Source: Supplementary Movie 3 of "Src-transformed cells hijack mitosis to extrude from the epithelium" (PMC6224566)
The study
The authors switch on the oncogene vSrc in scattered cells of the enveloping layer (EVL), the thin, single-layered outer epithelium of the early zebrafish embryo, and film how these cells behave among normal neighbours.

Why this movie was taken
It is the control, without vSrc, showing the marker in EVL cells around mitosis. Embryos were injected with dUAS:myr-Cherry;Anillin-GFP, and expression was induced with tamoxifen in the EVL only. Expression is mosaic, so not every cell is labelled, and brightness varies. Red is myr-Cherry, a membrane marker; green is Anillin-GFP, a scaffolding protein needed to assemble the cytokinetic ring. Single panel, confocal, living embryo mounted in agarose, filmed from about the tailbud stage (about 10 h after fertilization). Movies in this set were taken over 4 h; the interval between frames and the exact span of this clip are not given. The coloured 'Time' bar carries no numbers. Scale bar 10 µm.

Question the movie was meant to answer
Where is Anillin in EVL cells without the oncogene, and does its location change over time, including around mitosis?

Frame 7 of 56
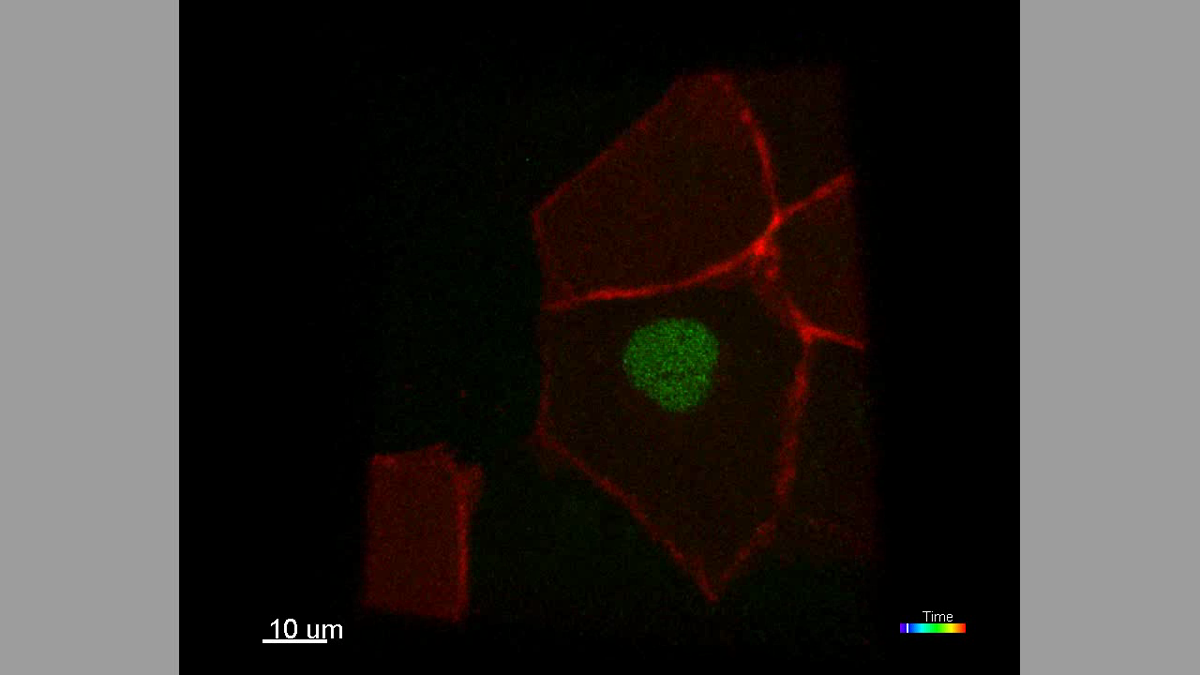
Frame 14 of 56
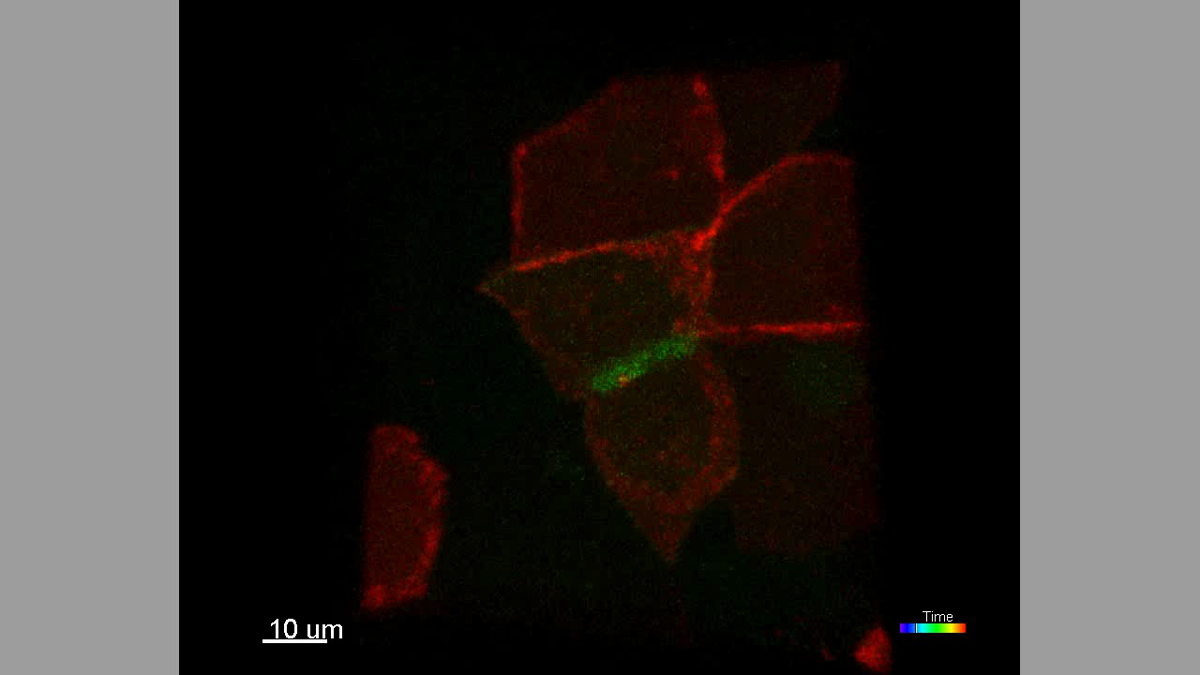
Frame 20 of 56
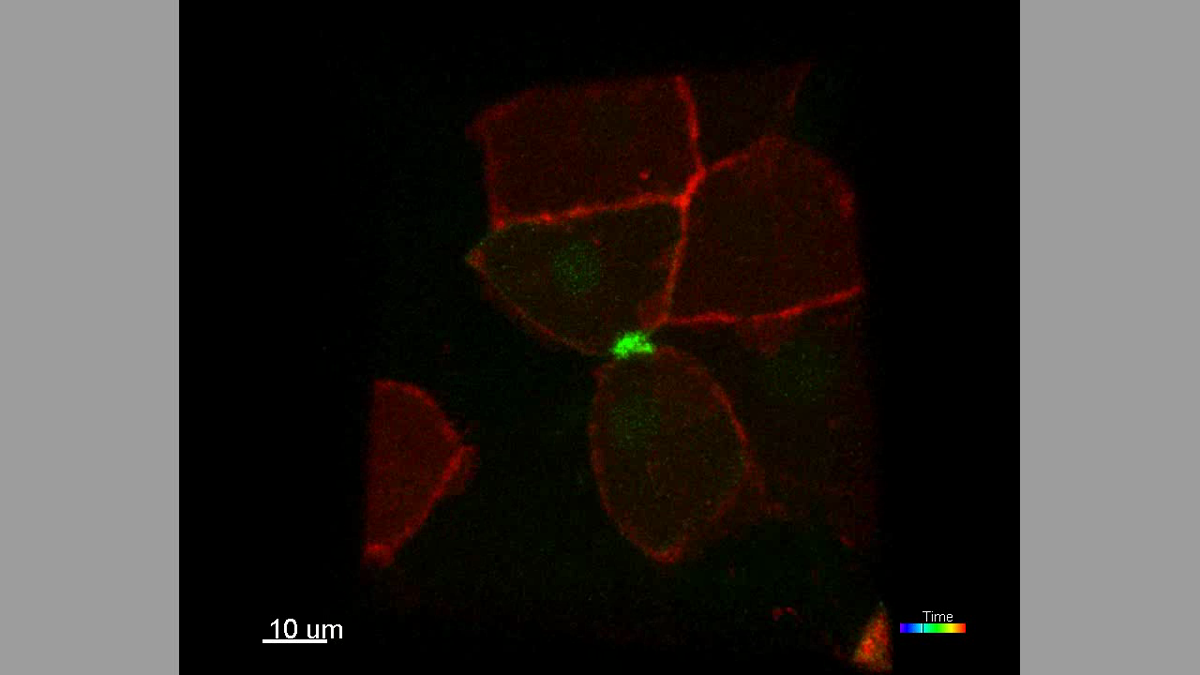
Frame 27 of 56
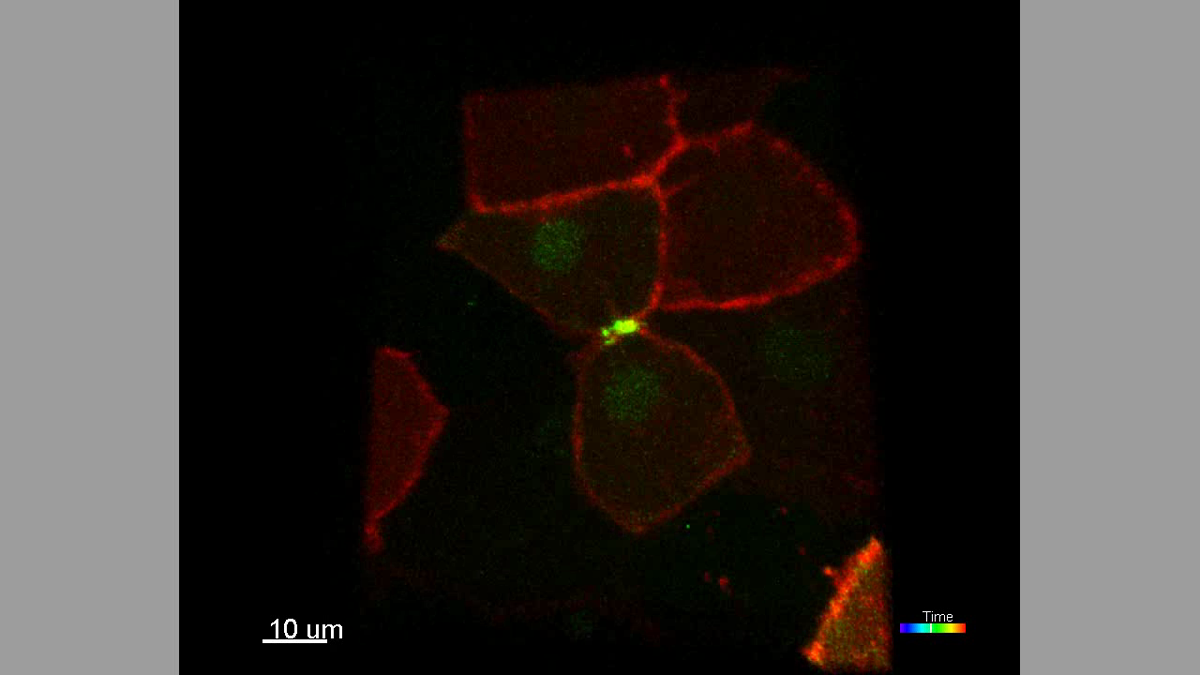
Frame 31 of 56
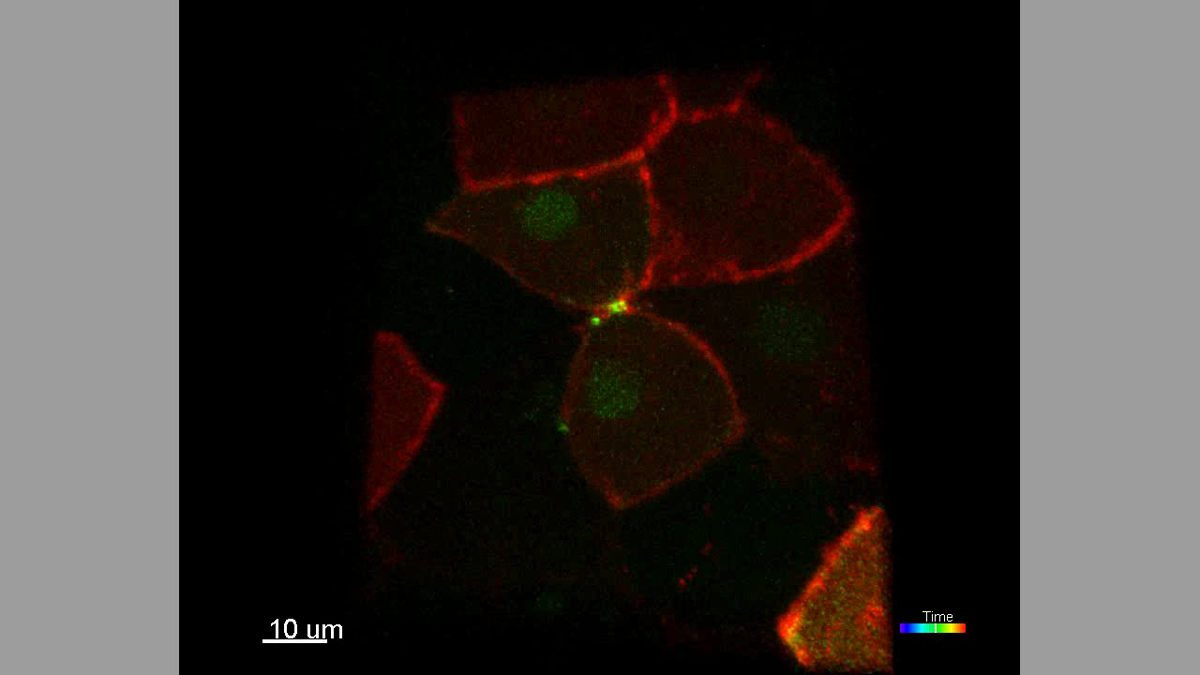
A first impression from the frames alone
The cleavage furrow closes unevenly, with one end staying next to an existing cell vertex. Seen: as the Anillin band shortens, its end beside the strongly labelled right-hand neighbour stays close to the vertex, while the opposite end moves in most of the distance. The bridge therefore forms beside that vertex, off the cell's midline. Known: eccentric closure occurs in several epithelia, often attributed to unequal adhesion or tension. Inference: stiffer or stronger adhesion on the vertex side may hold the ring there. The vertex could instead be pulled inward with the ring, which would hide ingression on that side.

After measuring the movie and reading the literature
Division furrow drags a cell corner inward
In the one dividing fish skin cell filmed here, the pinching ring drew both sides inward, evenly at first and perhaps slightly unevenly later, while the corner it shares with two neighbours was dragged about 13 micrometres inward instead of staying put.

What could not be tested comes first. No landmark on the cleft side of the ring was good enough to correct drift there, the movie shows one depth-ambiguous xy view, and nothing in it reports adhesion or tension. The main result rests on one division.

That cell's Anillin leaves the nucleus, forms a band at frame 13 and shortens to a bright spot by frame 23. The first reader saw one end stay by a vertex while the other did most of the moving.

The proximity is real: from frame 14 the ring's right end lies 14-28 px from the meeting point of the dividing cell and two neighbours. But that vertex is not a fixed post. In this 1 of 1 case it moves 108 px along the ring axis, while a nearby vertex away from the furrow moves 21 px: a net 87 px, about 13 µm, two thirds of it in the first two frames. The first reader named this alternative, that the vertex is pulled in and hides ingression on that side.

Between cortex and final ring tip, without drift correction, the cleft side ingresses 97 px and the vertex side 108 px, opposite to the claim. Correcting with upper and right-hand landmarks gives the vertex side 36-48% of the closure, leaning toward the claim. Frames 12-14 are even (59 against 65 px). Frames 14-23 are uneven with one landmark (59 against 22 px) but not uncorrected (39 against 43 px). The bridge lies 1.7-4.0 µm to the vertex side of the line between the daughter nuclei, a measure that needs no landmark and favours a slight bias.

Elsewhere there is no rule. Of two divisions measured in other movies, the Movie 7 control closes centrally (48-51%) and the Movie 5 vSrc cell is off-centre after correction (30-39%), with no visible vertex to relate it to. A third, in Movie 1, looks central by eye.

So a slight late off-centre closure is seen but not secured; a vertex holding the ring is contradicted by the vertex's own movement. The cause is untested. I claim nothing about EVL cells in general.

The source paper shows the same experiment in Supplementary Fig. 3A without discussing symmetry. Asymmetric closure in epithelia, and its dependence on adherens junctions in Drosophila, is established. What remains new is one modest example.

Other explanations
1) Real eccentric closure caused by stiffer or stronger adhesion at the vertex. For: late share 0.28; internuclear offset; one off-centre division in Movie 5. Against: the vertex gives way 58 px in two frames; Movie 7 central (1 of 2 measured divisions elsewhere). The cause needs a tension or adhesion test (laser cut, myosin or cadherin marker) that cannot be run here. About 20%.
2) Drift or shear only. Upper and right landmarks move 10-35 px along the ring axis, comparable in size to the bias, which vanishes without correction. Against: the internuclear offset needs no external landmark. About 10%.
3) Depth: if the ring closes from basal to apical, xy tips mix depths. Untestable in this single panel. About 5%.
A contributing reading bias (inference): the cleft-side notch faces dark unlabelled cells and is conspicuous, whereas the vertex-side furrow is masked by bright neighbour membranes.

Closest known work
Nearest opened: PMC10709429, C. elegans asymmetric ring closure. Its introduction says unilateral cytokinesis is ubiquitous, is mechanically regulated in epithelia, and that loss of adherens junction components makes closure symmetric in Drosophila embryonic and follicular epithelia. Same: contact on one side biases closure. Differs: organism, eccentricity quantified, cause tested. Left as new here: only a single zebrafish EVL example of a possible small late bias beside a vertex that moves; no new mechanism.
PMC8034978 (opened): same tissue; rings progress basal to apical; no in-plane bias in the passages read.
PMC6381790 (opened): Xenopus, tricellular junctions predict division orientation; no furrow eccentricity in the passages read.
PMC5357043 (opened): review of the lateral membrane; only its abstract was returned.
PMC12013513 (abstract only): anillin in unilateral furrowing of the worm zygote.
PMC6224566 is the source.

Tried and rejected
Template tracking of the furrow vertex slid along the neighbour junction and was discarded; positions were read by eye instead. The faint left nucleus and left red cell were rejected as cleft-side references: too dim, clipped or deforming. Where they did track, they moved toward the ring, which would cancel or reverse the bias. Movie 4 has no division. A first summary table was lost to oversized printing and rerun. No time per frame, so no speeds. Literature searches found no paper on in-plane furrow eccentricity in the EVL; that is not proof of absence.

